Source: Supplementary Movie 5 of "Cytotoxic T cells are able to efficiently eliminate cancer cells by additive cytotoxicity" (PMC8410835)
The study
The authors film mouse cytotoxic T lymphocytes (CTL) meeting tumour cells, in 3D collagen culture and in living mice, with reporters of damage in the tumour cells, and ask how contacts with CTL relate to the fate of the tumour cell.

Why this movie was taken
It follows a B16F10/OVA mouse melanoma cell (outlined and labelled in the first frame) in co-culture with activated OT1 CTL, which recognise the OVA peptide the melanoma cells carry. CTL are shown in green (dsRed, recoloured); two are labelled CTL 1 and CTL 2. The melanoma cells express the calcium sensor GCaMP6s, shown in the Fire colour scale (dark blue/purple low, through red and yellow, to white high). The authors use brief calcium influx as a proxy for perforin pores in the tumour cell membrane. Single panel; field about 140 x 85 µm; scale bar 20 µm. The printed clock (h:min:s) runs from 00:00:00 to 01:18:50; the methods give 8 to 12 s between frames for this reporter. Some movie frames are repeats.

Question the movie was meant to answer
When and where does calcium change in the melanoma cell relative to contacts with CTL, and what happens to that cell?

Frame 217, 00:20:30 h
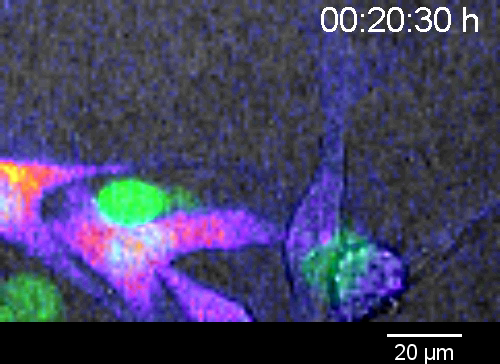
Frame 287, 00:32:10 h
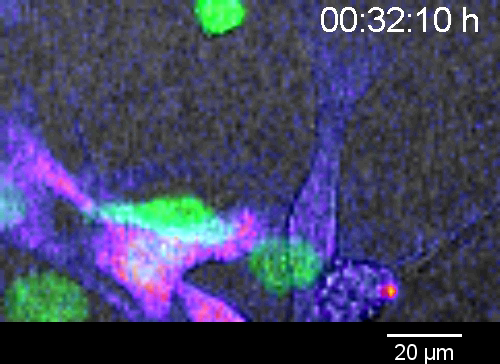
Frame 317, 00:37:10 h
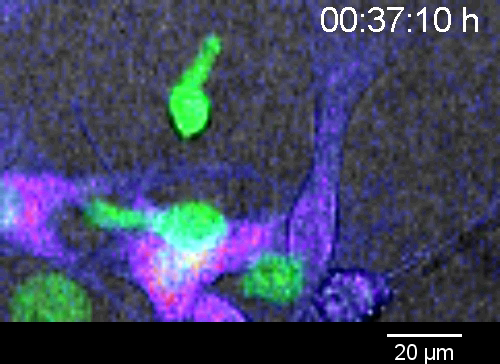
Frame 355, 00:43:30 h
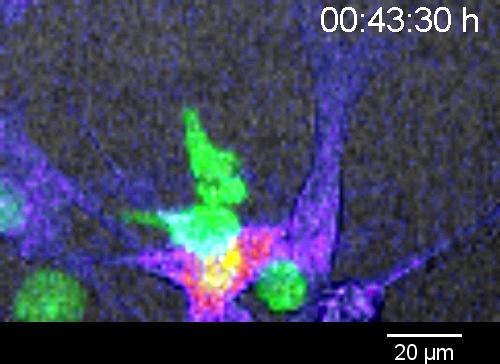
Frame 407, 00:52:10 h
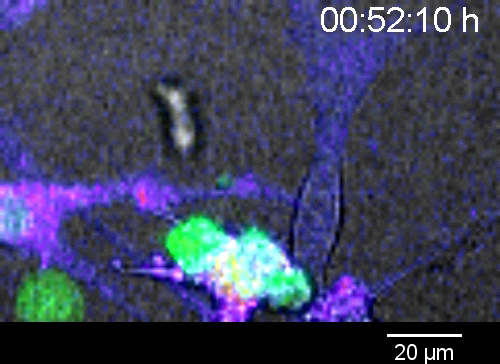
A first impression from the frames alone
Calcium instability starts in a cell well after its overlap with CTL 2 ended. Seen: CTL 2 overlaps this cell for much of the first half hour, while the cell changes from a spread triangle to a small rounded body. A spot on its far edge flares at 31:20 and 32:10. CTL 2 then separates, and from 53:40 the whole cell spikes repeatedly, then fluctuates at a high level to the end. The notes call these rises contact-free, but the cell has an earlier history of overlap with CTL 2. Inference: it may carry delayed damage from sublethal hits or granzyme, or may be responding to factors from the dying target, since spiking begins as the target contracts. Whether it was truly touched is unknown.

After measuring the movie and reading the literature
Late calcium spiking in a neighbouring tumour cell
One small, tumour-like cell beside a melanoma cell under T-cell attack stays calcium-quiet for most of an hour and then spikes about once a minute with no labelled T cell visibly on it, but a T cell had come back to its edge about five minutes earlier, so the cause is open.

What is missing comes first: contact in depth, perforin dependence and the spike origin are untested or unresolved, so no cause is shown. The claim rests on one cell in one movie.

The movie follows a melanoma cell under serial T-cell attack. Beside it lies a dim granular cell that the legend and Fig. 5a leave unlabelled. The first reader saw it overlapped by CTL 2, rounding, and later spiking with calcium.

The calcium activity is real. The cell is flat from 20 to 30 min. A small spot flares on its far edge at 31:20-32:10, as CTL 2 separates. From 52:10 the whole cell brightens, and 23 peaks follow from 53:50 to 78:30, mostly 50-100 s apart. The same detector finds 0 peaks in this cell earlier and, later, 1 in one left-cell region and 0 in the vertical cell and background: 1 of 3 cells measured has the train. The left cell does fluctuate more weakly.

The 'well after overlap' framing is weakened. CTL 2 leaves the outline at about 30-31 min but returns to within about 0.6 µm at 47 min, then withdraws. Spiking starts about 5 min after that. Weaker rises on the right margin at 44-45 min precede the return. Against contact as the cause, no sampled frame during spiking has green overlapping the cell. Against calling it contact-free, the cell sinks through the lower field edge and an unlabelled lymphocyte-like cell is present. The early overlap is a projection: flares at 1:40 and 17:20 follow the target's arm while most of the granular cell stays dim.

Recent or hidden CTL contact leads at about 40%: lags of minutes to over an hour are published, and Fig. 6g shows repeated calcium in cells in CTL-rich tissue. Minute-spaced peaks are faster than the 18 min perforin interval, suggesting internal oscillation (inference). Spontaneous spiking (30%) has precedent in Supplementary Fig. 3c and in B16 in liver, but is sparser there. A dying-target signal (15%) has precedent after light injury, but 0 of 2 other neighbours here and neither region in Movie 2 responded comparably. Damage from the first overlap (15%) remains possible.

The nearest paper opened is PMC7681101. What is left as new is one train of peaks after a labelled CTL withdrew: a caution against reading every calcium peak as a T-cell hit, not a mechanism.

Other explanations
1. Spontaneous oscillation (about 30%). FOR: no labelled contact at onset; the paper plots three contact-free spikes in about 30 min (Supplementary Fig. 3c) and weak activity in a 'No CTL' cell (Supplementary Fig. 6c); B16 cells in liver have spontaneous influx under 30 s; the left cell here fluctuates. AGAINST: 23 peaks and near-continuous elevation exceed those examples; abrupt onset after a long quiet period; the vertical cell gives 0 peaks.
2. Signal from the dying target (about 15%). FOR: spiking starts as the target contracts; B16-F10 cells pass ATP/connexin-hemichannel calcium waves to neighbours after light injury. AGAINST: 0 of 2 other neighbours here gives a comparable train, late correlation with target brightness 0.15, and Movie 2 neighbours stay flat.
3. Delayed damage from the first overlap, the reader's first option (about 15%). FOR: about 30 min of overlap and rounding (judged by eye). AGAINST: overlap is a projection; flares at 1:40 and 17:20 run along the target's arm while most of the granular cell stays dim; CTL 2's return gives a shorter history.
Scaling, drift or repeated frames as cause: not supported.

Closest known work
Nearest: PMC7681101 (opened): B16-OVA with OT-I CTL in liver; spontaneous influx under 30 s without CTL, prolonged influx with contact, about 40 min before apoptosis. Left as new: a train of peaks after a labelled CTL has withdrawn, in one cell.
PMC8410835 (source, opened): spontaneous fluctuations and delayed first events; does not describe this cell.
PMC8533914 (opened): calcium waves and caspase-3 in B16-F10 neighbours of light-injured cells; trigger differs.
PMC4496347 (not opened, abstract): similar, photodynamic.
PMC7386628 (not opened, abstract): delayed-onset multiple-hit models.

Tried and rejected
Global scaling: background and vertical cell flat. Repeated frames: only up to about frame 200. Frames 181-183 above threshold: the target's flare crossing the ROI, not a granular-cell event. Nearest-green distance from the ROI centre replaced by edge gap, as it hides near-contact. Spike-origin test: inconclusive. Movie 2 'left arm' ROI contains the target's own arm, so it was not used. Rounding not measured: CTL 2 and the field edge hide the outline. My first report said CTL 2 withdraws only as spiking starts; it begins by frame 382, about 4 min earlier.

